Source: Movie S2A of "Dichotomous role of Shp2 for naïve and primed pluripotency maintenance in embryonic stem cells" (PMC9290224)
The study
The authors work with mouse embryonic stem cells (ESCs) in naïve and primed pluripotent states. They deplete or chemically inhibit Shp2, a tyrosine phosphatase and signalling adapter encoded by Ptpn11, and test what it does in each state.

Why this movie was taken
It is one of four live movies accompanying one figure panel, covering wild-type (WT) and Shp2-knockdown ESCs, each in LIF+2i or in LIF only. This one is WT in LIF+2i, the standard naïve medium: leukemia inhibitory factor plus inhibitors of Mek1 (PD0325901) and Gsk3β (CHIR99021). The cells are OG2 mouse ESCs, in which GFP (green) is driven by an Oct4 promoter lacking its proximal enhancer and is used as a reporter of the naïve state. Single panel, GFP fluorescence, labelled "WT LIF+2i". The methods say live images were taken every hour on a JuLi Stage imager; the file has 61 frames, with no printed clock. Scale bar 250 µm.

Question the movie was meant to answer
How do the GFP signal, cell number and colony shape of WT ESCs behave over time in LIF+2i?

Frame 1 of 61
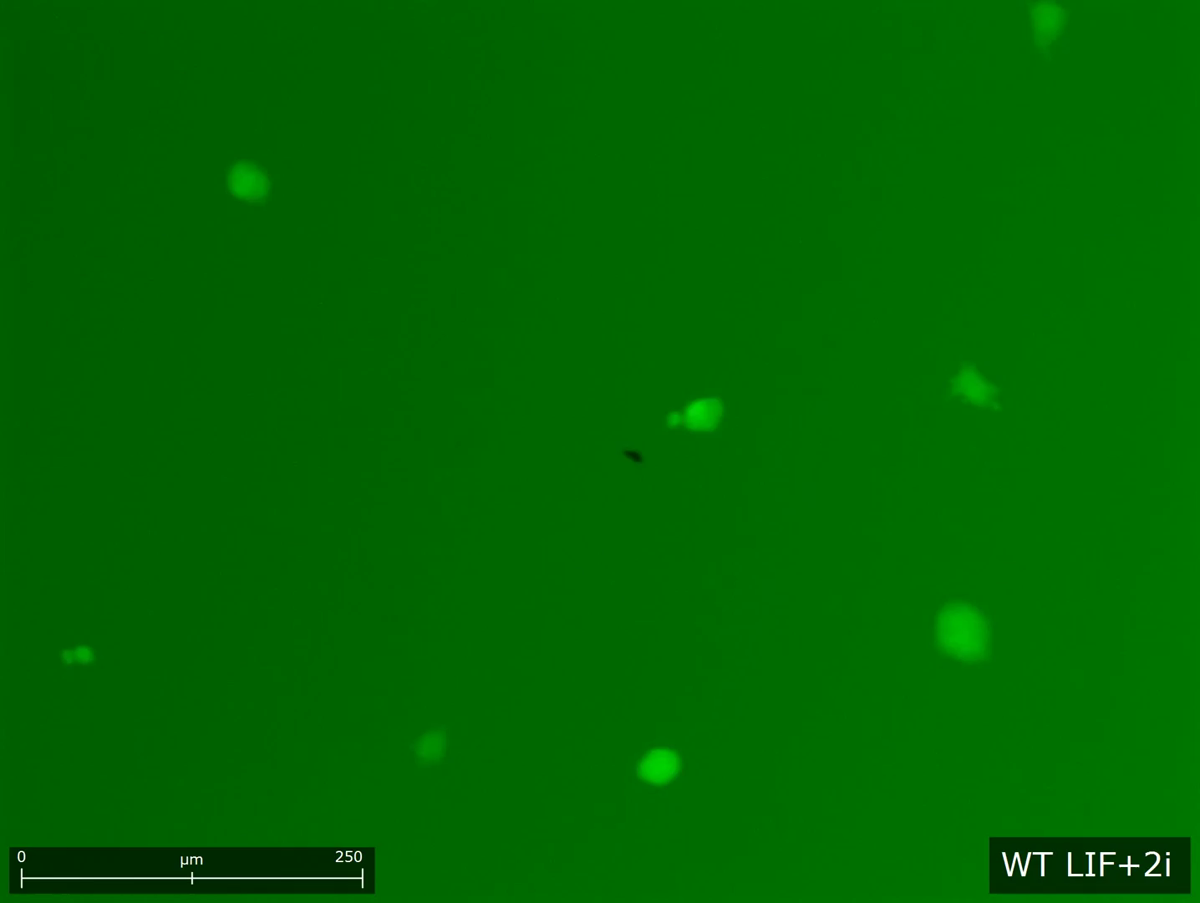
These are wild-type mouse ESCs, sparsely seeded and held near the ground state of the pre-implantation epiblast. From other work, LIF acts through gp130 and JAK to activate Stat3, which supports Klf4 and Tfcp2l1. PD0325901 blocks Mek, and so the Erk signal that pushes cells toward differentiation, while CHIR99021 inhibits Gsk3β, stabilising β-catenin and relieving Tcf7l1 repression of naïve genes. Shp2 normally promotes Ras–Erk signalling and can dampen Stat3, so 2i already blocks much of its pro-differentiation output downstream. This movie supplies the baseline against which Shp2 loss and removal of 2i can be judged.

The reporter uses the Oct4 distal enhancer, which is active in naïve cells and falls silent in primed ones, although stable GFP would lag behind any shut-off.

At the start, all eight or so visible units express GFP at differing levels, so the naïve programme is already on. Most are rounded and about 25–40 µm across, larger than a typical single ESC, so they are probably clumps of a few cells, though defocus may enlarge some. One near the right edge has an irregular, spiky outline, suggesting attachment and spreading. Another carries a small GFP-positive body, either a small neighbouring cell or a bleb. High background could hide GFP-low cells. No domed colonies have formed yet.

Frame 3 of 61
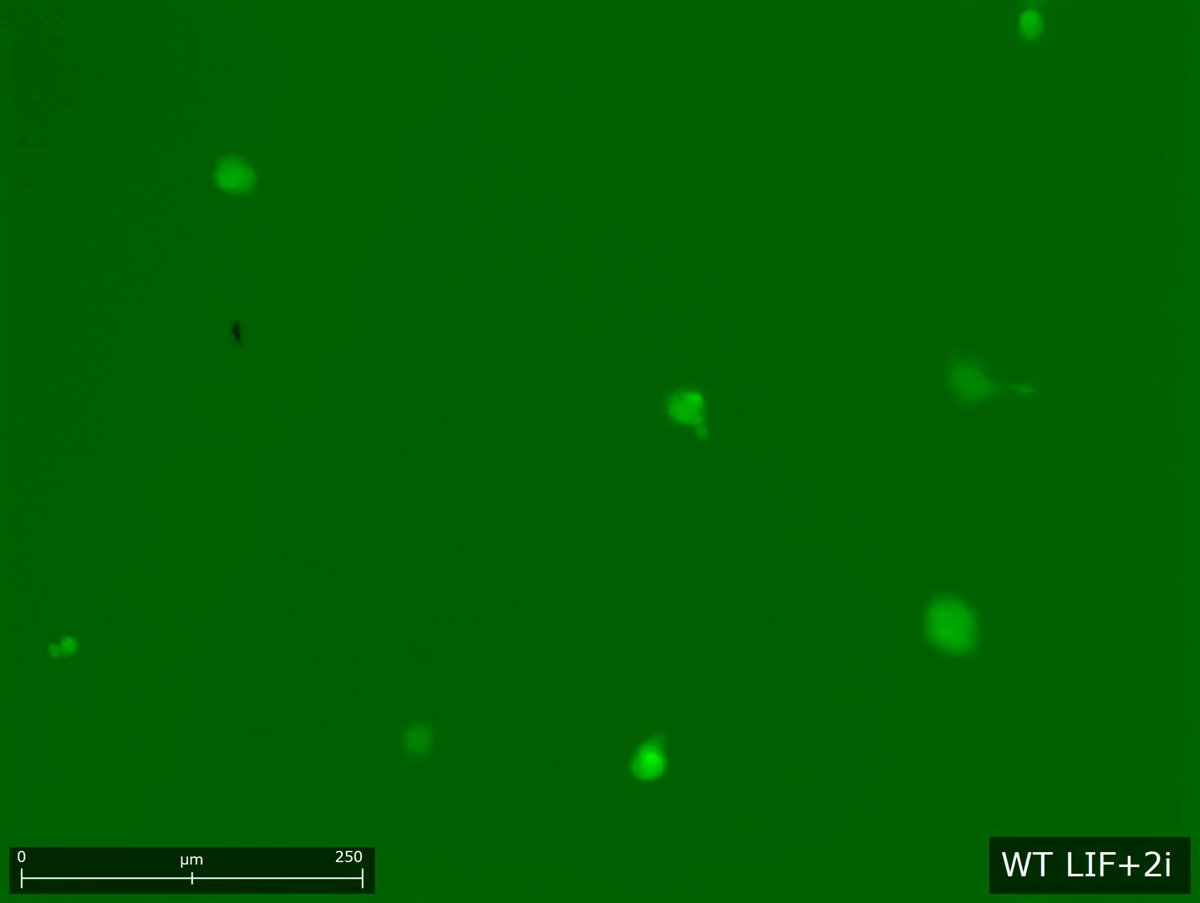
The ESCs are still settling and remodelling their surfaces rather than building colonies. Over about two hours the same eight or so units persist, with no clear division. The spiky unit now has a rounder body and a thin process roughly 30 µm long, ending in a small GFP-filled swelling. This is probably an actin-driven protrusion probing the substrate, or a tail left behind as the body rounded up; a small neighbour linked by a thread is also possible. The topmost unit has drawn in from a teardrop to a compact sphere, probably by cortical actomyosin contraction. The central unit's small appendage has moved to its other side, and the bright lower unit now bears a fainter bulge, so contacts or blebs are being rearranged.

GFP persists in every unit. The dimmer body of the process-bearing unit probably reflects shape or focus, since stable GFP should not fall much in two hours through promoter shut-off. The largest unit is nearly unchanged, so growth is not yet evident.

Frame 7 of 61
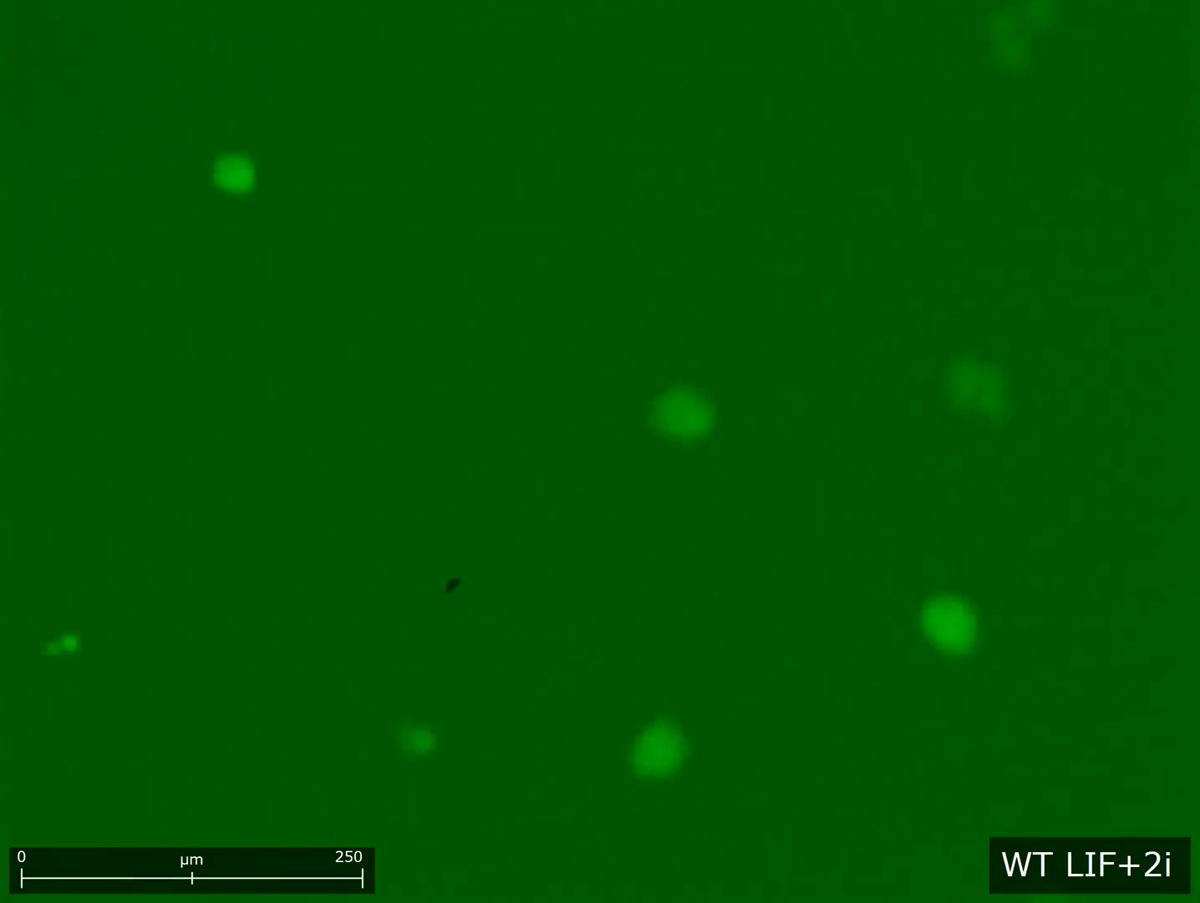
Several ESCs are now spreading or growing into broader units, while others stay compact. Over about four hours, the central and lower units widen from roughly 25–30 to 45 µm and absorb their appendages. The process-bearing unit withdraws its thread and becomes a broad, lobed patch, which fits a transient protrusion better than a lasting link to a neighbour. The topmost sphere opens into a faint patch, first two-lobed and then with three roughly cell-sized lobes. Focus softened along the way, but the upper-left unit and the small pair are sharp again, so blur alone does not explain the widening.

Integrin-based adhesion and flattening would probably spread the same GFP over a larger area, so dimming here need not mean loss of the naïve programme. The topmost unit's rounding and re-spreading into several lobes could also be a division, making mitotic rounding an alternative to the simple contraction I suggested earlier. Cleavage is not seen, and the unit lies at the field edge, so one lobe may have come from outside. The largest unit remains compact and barely changed.

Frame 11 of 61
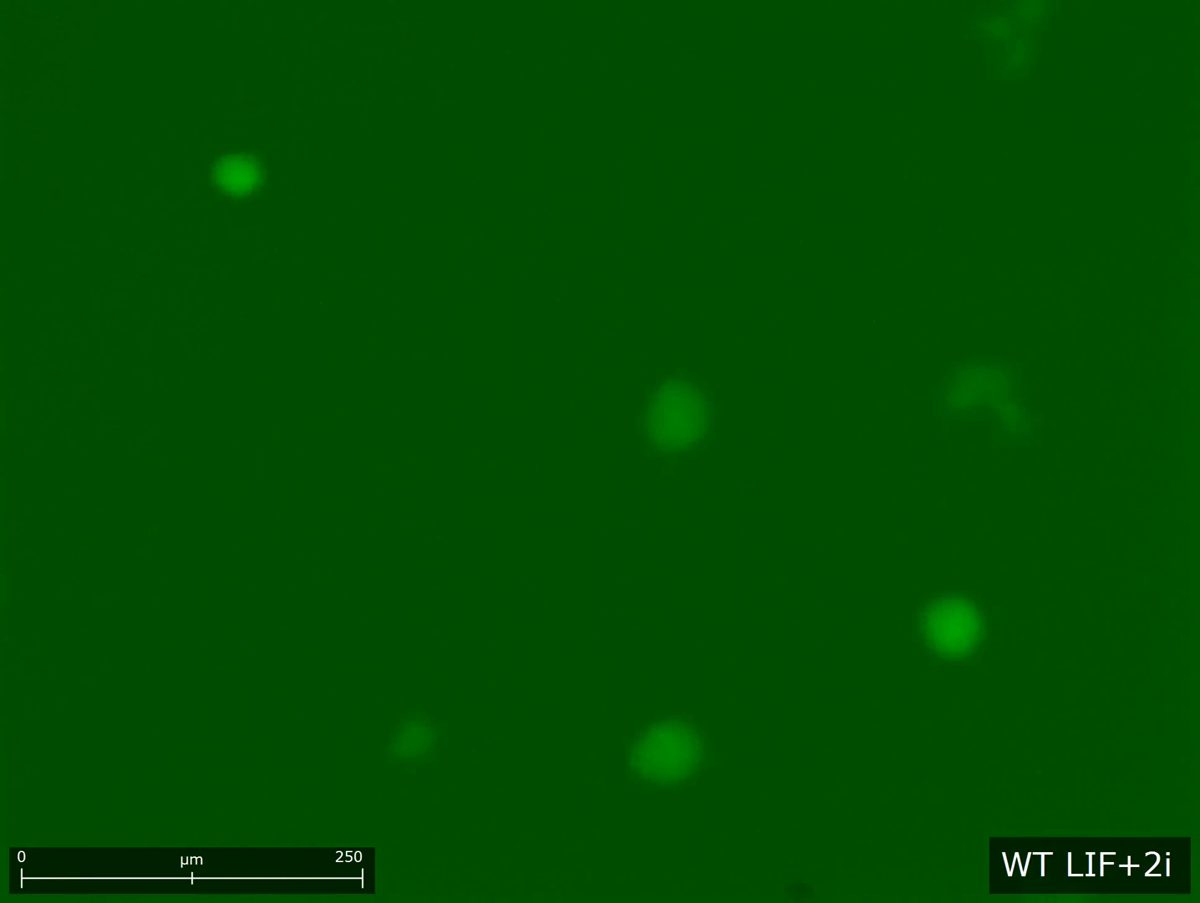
The WT ESCs are diverging: some clumps broaden while staying cohesive, and two units spread irregularly. Over about four hours the central unit lengthens to roughly 55 µm and the lower one widens to about 50 µm, both with smooth outlines. E-cadherin adhesion and cortical tension probably hold their cells together, while growth, flattening or unresolved divisions could each add area. The brightest compact unit mainly rounds up.

The patch at the right opens within an hour into a bent shape with an extending arm, then keeps it, so its cells probably crawl or spread along the substrate. The topmost unit resolves into three cell-sized bodies with gaps between them, so the rounded unit seen earlier may have held or produced several cells, although one could have come from beyond the field edge. Weak GFP in both groups still fits thin spreading, though background also falls and reporter decline cannot be excluded.

The small pair near the left edge persists, then vanishes within the last hour. Detachment or lysis explains such abrupt loss better than promoter silencing, leaving seven visible units.

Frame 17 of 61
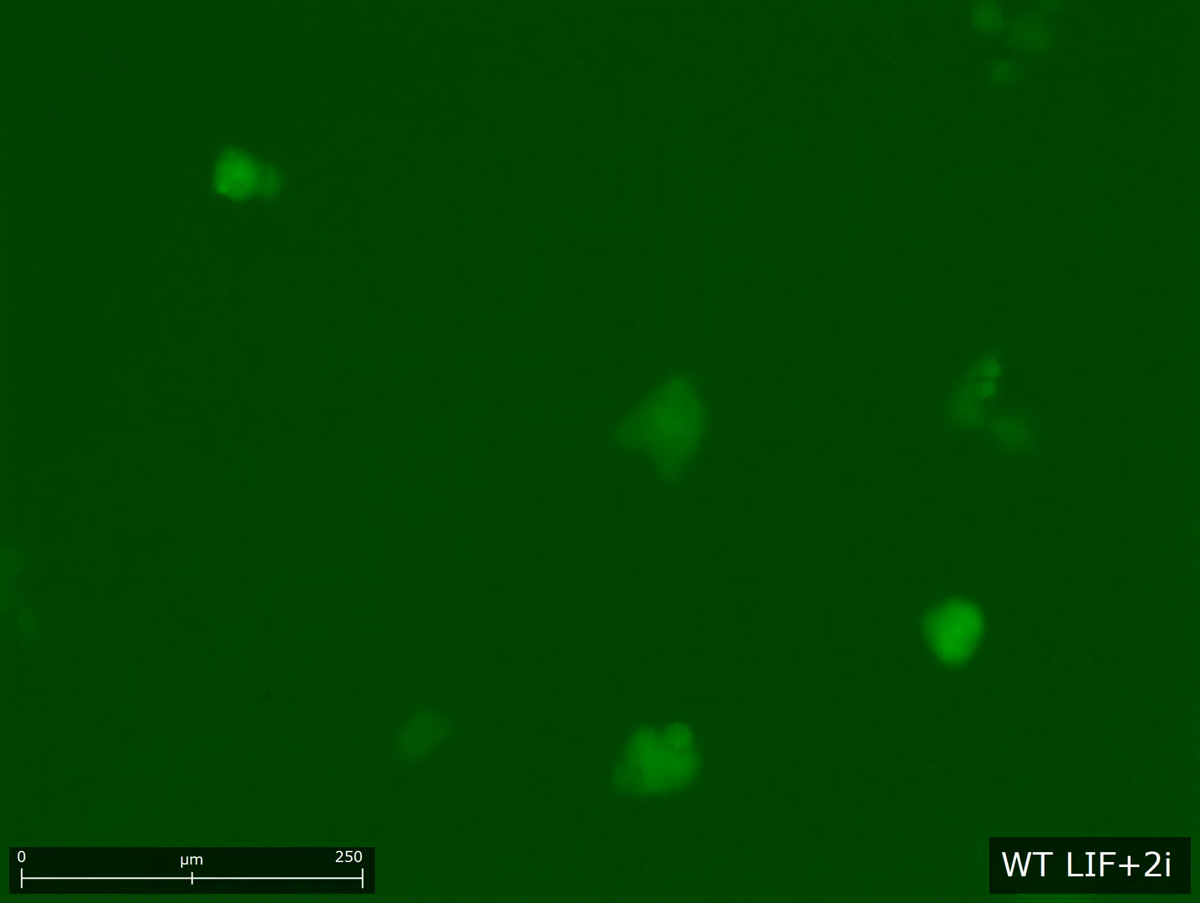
The WT ESC clumps are now resolving into groups of cells, probably through division as well as spreading. Over about six hours, the central unit shows several round bodies along one side for a single frame, then loses them and spreads into a pointed patch roughly 70 µm across. Mitotic rounding followed by re-adhesion would fit this sequence and hourly sampling. Transient blebbing is possible, but renewed spreading argues against death of the unit.

In the topmost group, one of three cells is replaced by two equal, touching bright bodies about 11 µm across, which are gone an hour later. This is the pattern expected of a cell caught just after cleavage. The right-hand patch shows a similar bright pair in the last hour as one piece separates from it. The daughters cannot be followed further yet.

The upper-left unit shows one intense round body, then becomes two-lobed and elongates to about 50 µm, while the lower clump becomes knobbly but cohesive. The brightest compact unit barely grows. GFP persists throughout, with dimming mainly where cells spread.

Faint GFP appears at the left edge, but it lies tens of micrometres from where the pair was and spreads in from outside the field. It is probably another colony, so loss of the pair still stands.

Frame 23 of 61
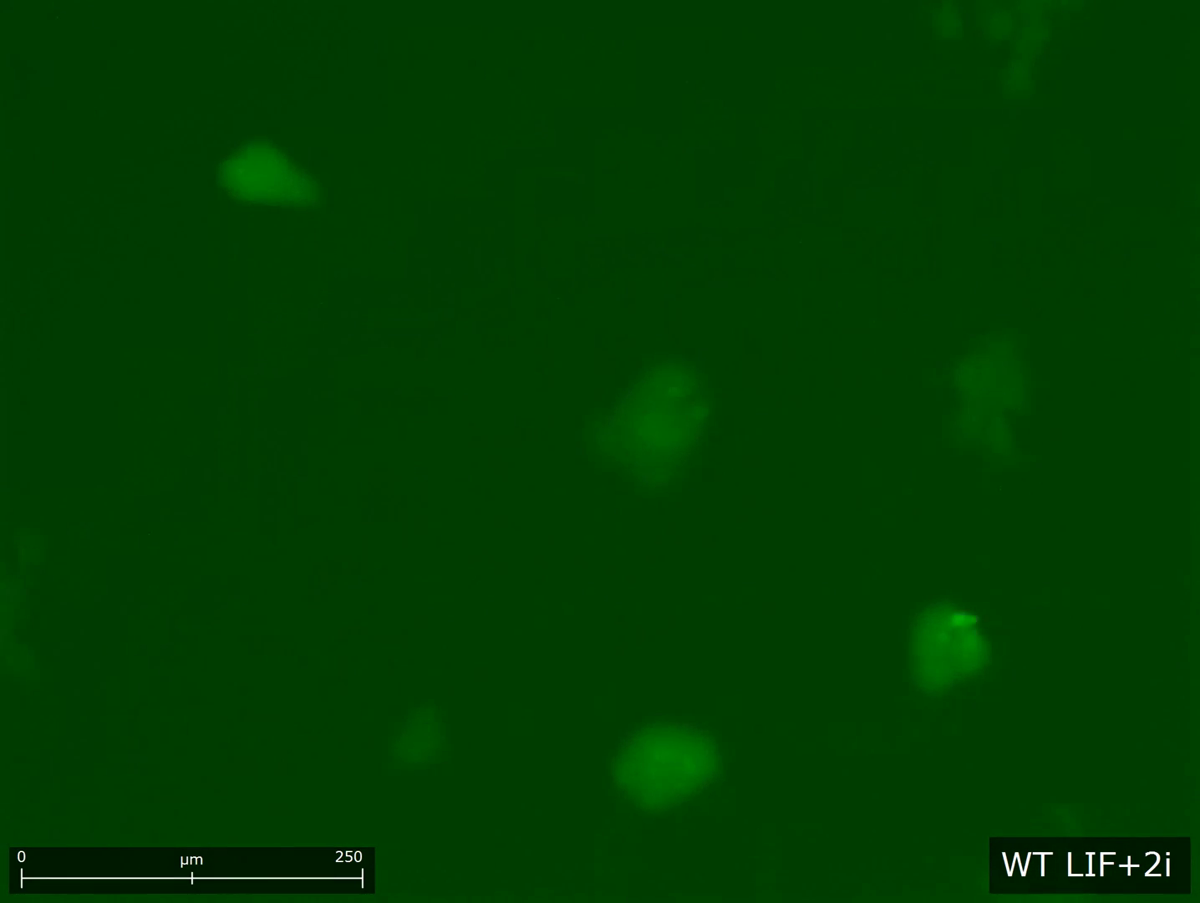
The WT ESC clumps are consolidating into small colonies, with growth and flattening probably both adding area. The lower clump changes from knobbly to smooth within about three hours and reaches roughly 75 by 65 µm. Cadherin-based compaction would pull its cells together this way, although softer focus also hides boundaries. The upper-left unit likewise smooths and lengthens to about 75 µm.

The brightest unit, static until now, becomes lobed within an hour and then enlarges to about 55 by 65 µm. Its lobes suggest several cells rearranging or dividing. A small, intense body appears on its edge in the last hour; a rounded mitotic cell or a condensed dying cell could produce it, and later frames may distinguish them.

The right-hand patch loses its bright round bodies, while a separate spindle-shaped piece, probably a migrating cell, becomes indistinguishable from the patch, so the earlier separation was not lasting. The topmost group stays loose and faint but now resolves as about five cell-sized bodies instead of three. GFP persists, and although intensity falls as colonies expand, the total GFP of the central, upper-left, lower and brightest colonies rises by roughly 20–40%. Thinning therefore explains the dimming better than reduced reporter expression.

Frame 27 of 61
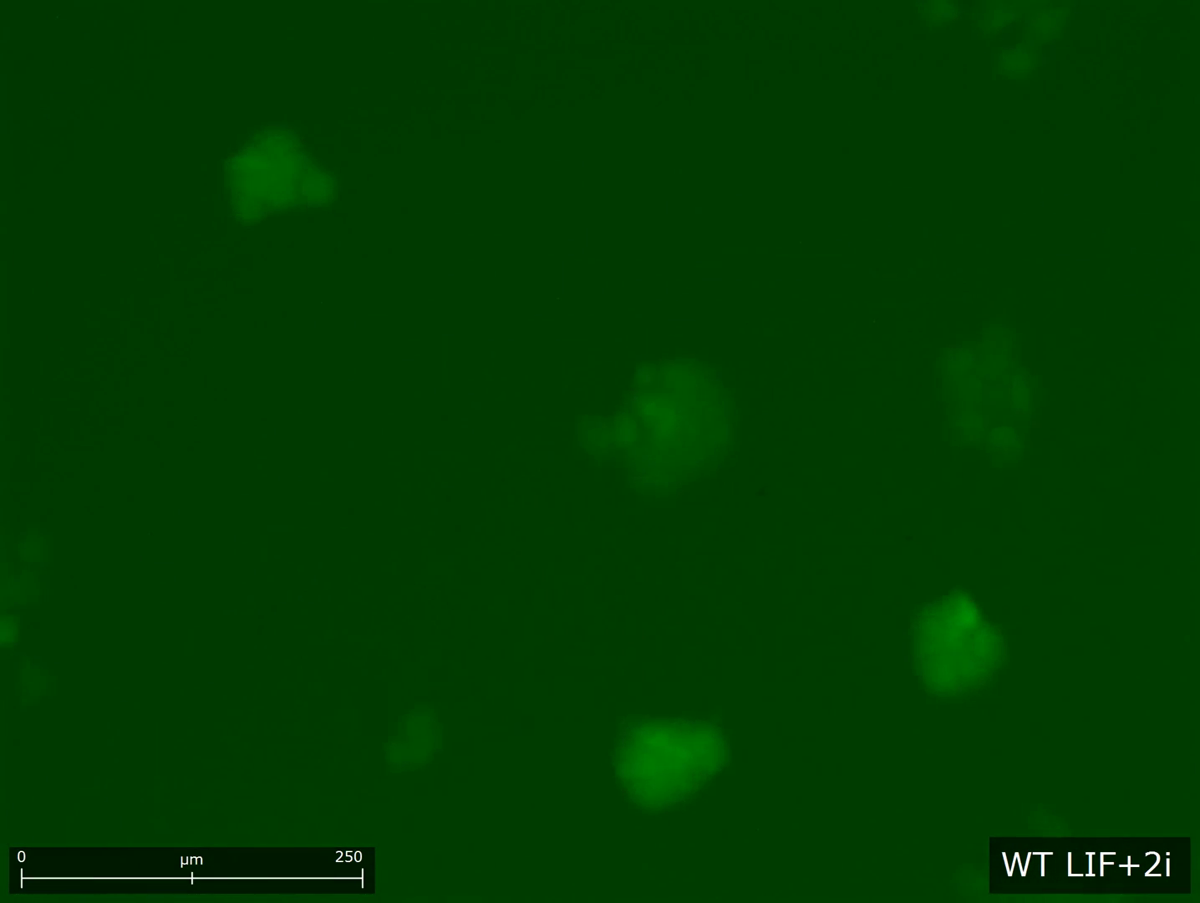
The WT ESC colonies keep enlarging while staying cohesive, which fits continued proliferation under LIF+2i, although flattening could still contribute. Over about four hours the upper-left colony broadens from roughly 50 to 70 µm across its short axis and becomes lobed, while the brightest colony reaches about 70 by 80 µm. The lower colony barely grows but becomes notched, then angular, so its smooth outline was temporary; its cells are probably still exchanging contacts.

The intense body on the brightest colony loses its sharp brightness within an hour, but a softer GFP-rich region remains there and shifts to a protruding tip. A rounded mitotic cell rejoining its neighbours would fit, but clearance of a dying cell or a focus change remains possible.

In the central colony, a broad dome-like body forms beside a short arm of rounded, cell-sized units, suggesting cohesive and looser cells within one colony. The right-hand patch also broadens but stays faint. GFP persists in every colony, with no sign of synchronous reporter loss.

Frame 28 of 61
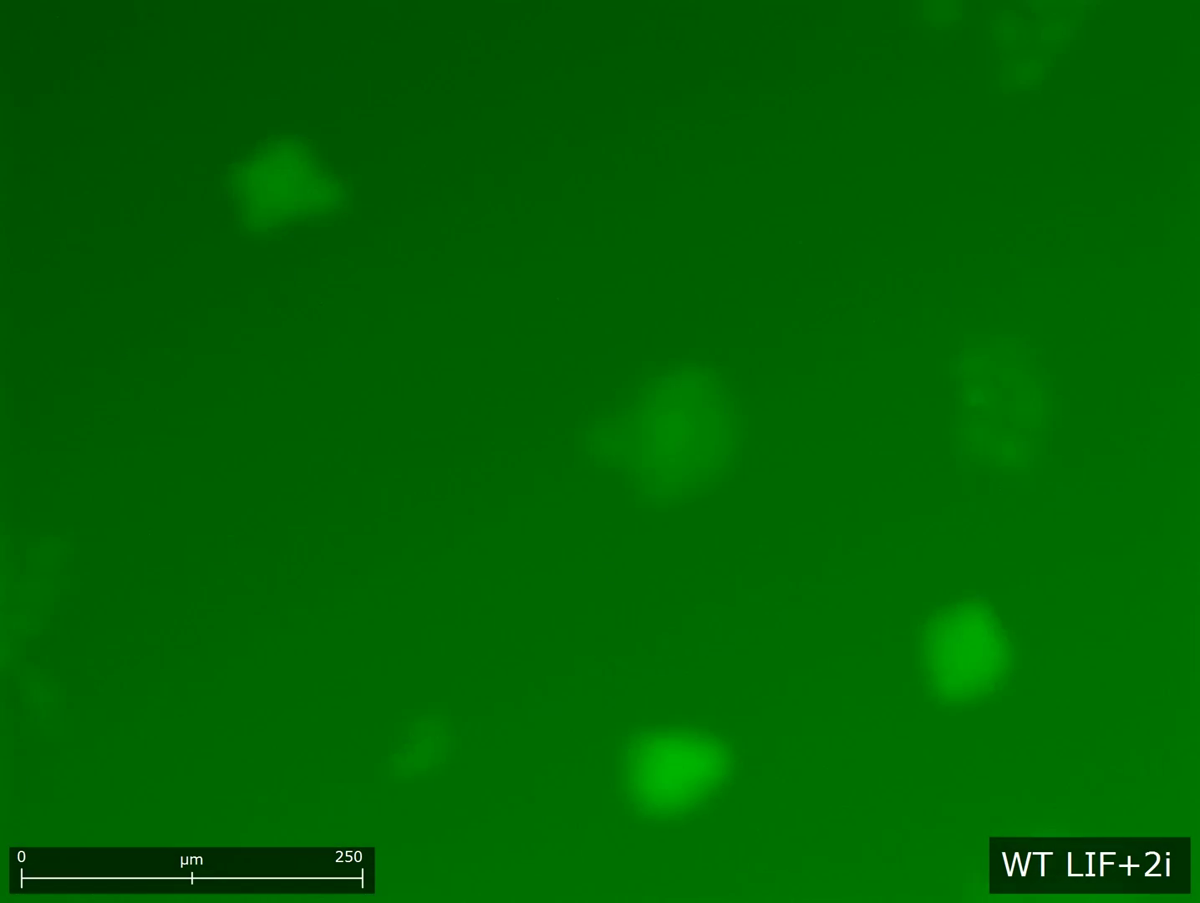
The WT ESC colonies are essentially unchanged over this hour, and the apparent jump in GFP is not a burst of reporter expression. Cell-free areas brighten by about two-thirds, while the colonies' excess over them changes by no more than about 15%, so the extra signal is mostly background. All colonies also shift together by about 8 µm, which fits the plate being moved or handled rather than coordinated migration. Fresh, autofluorescent medium would explain both, and the companion knockdown well in LIF+2i and WT well in LIF alone brighten in the same way at about the same time. A medium change is therefore likely, and would renew LIF and, here, the inhibitors, although the movie does not show it directly.

The main colonies keep their size and arrangement, so they remain attached and cohesive. The brightest colony loses its distinct GFP-rich tip and looks smoother, but focus has softened everywhere, so this is not evidence of compaction or of the fate of that cell. A small, intense body at the left edge no longer stands out, although the shift should have brought it further into view. That cell may have re-spread or been lost, with blur contributing. The fainter colonies remain GFP-positive, although their contrast is now reduced.

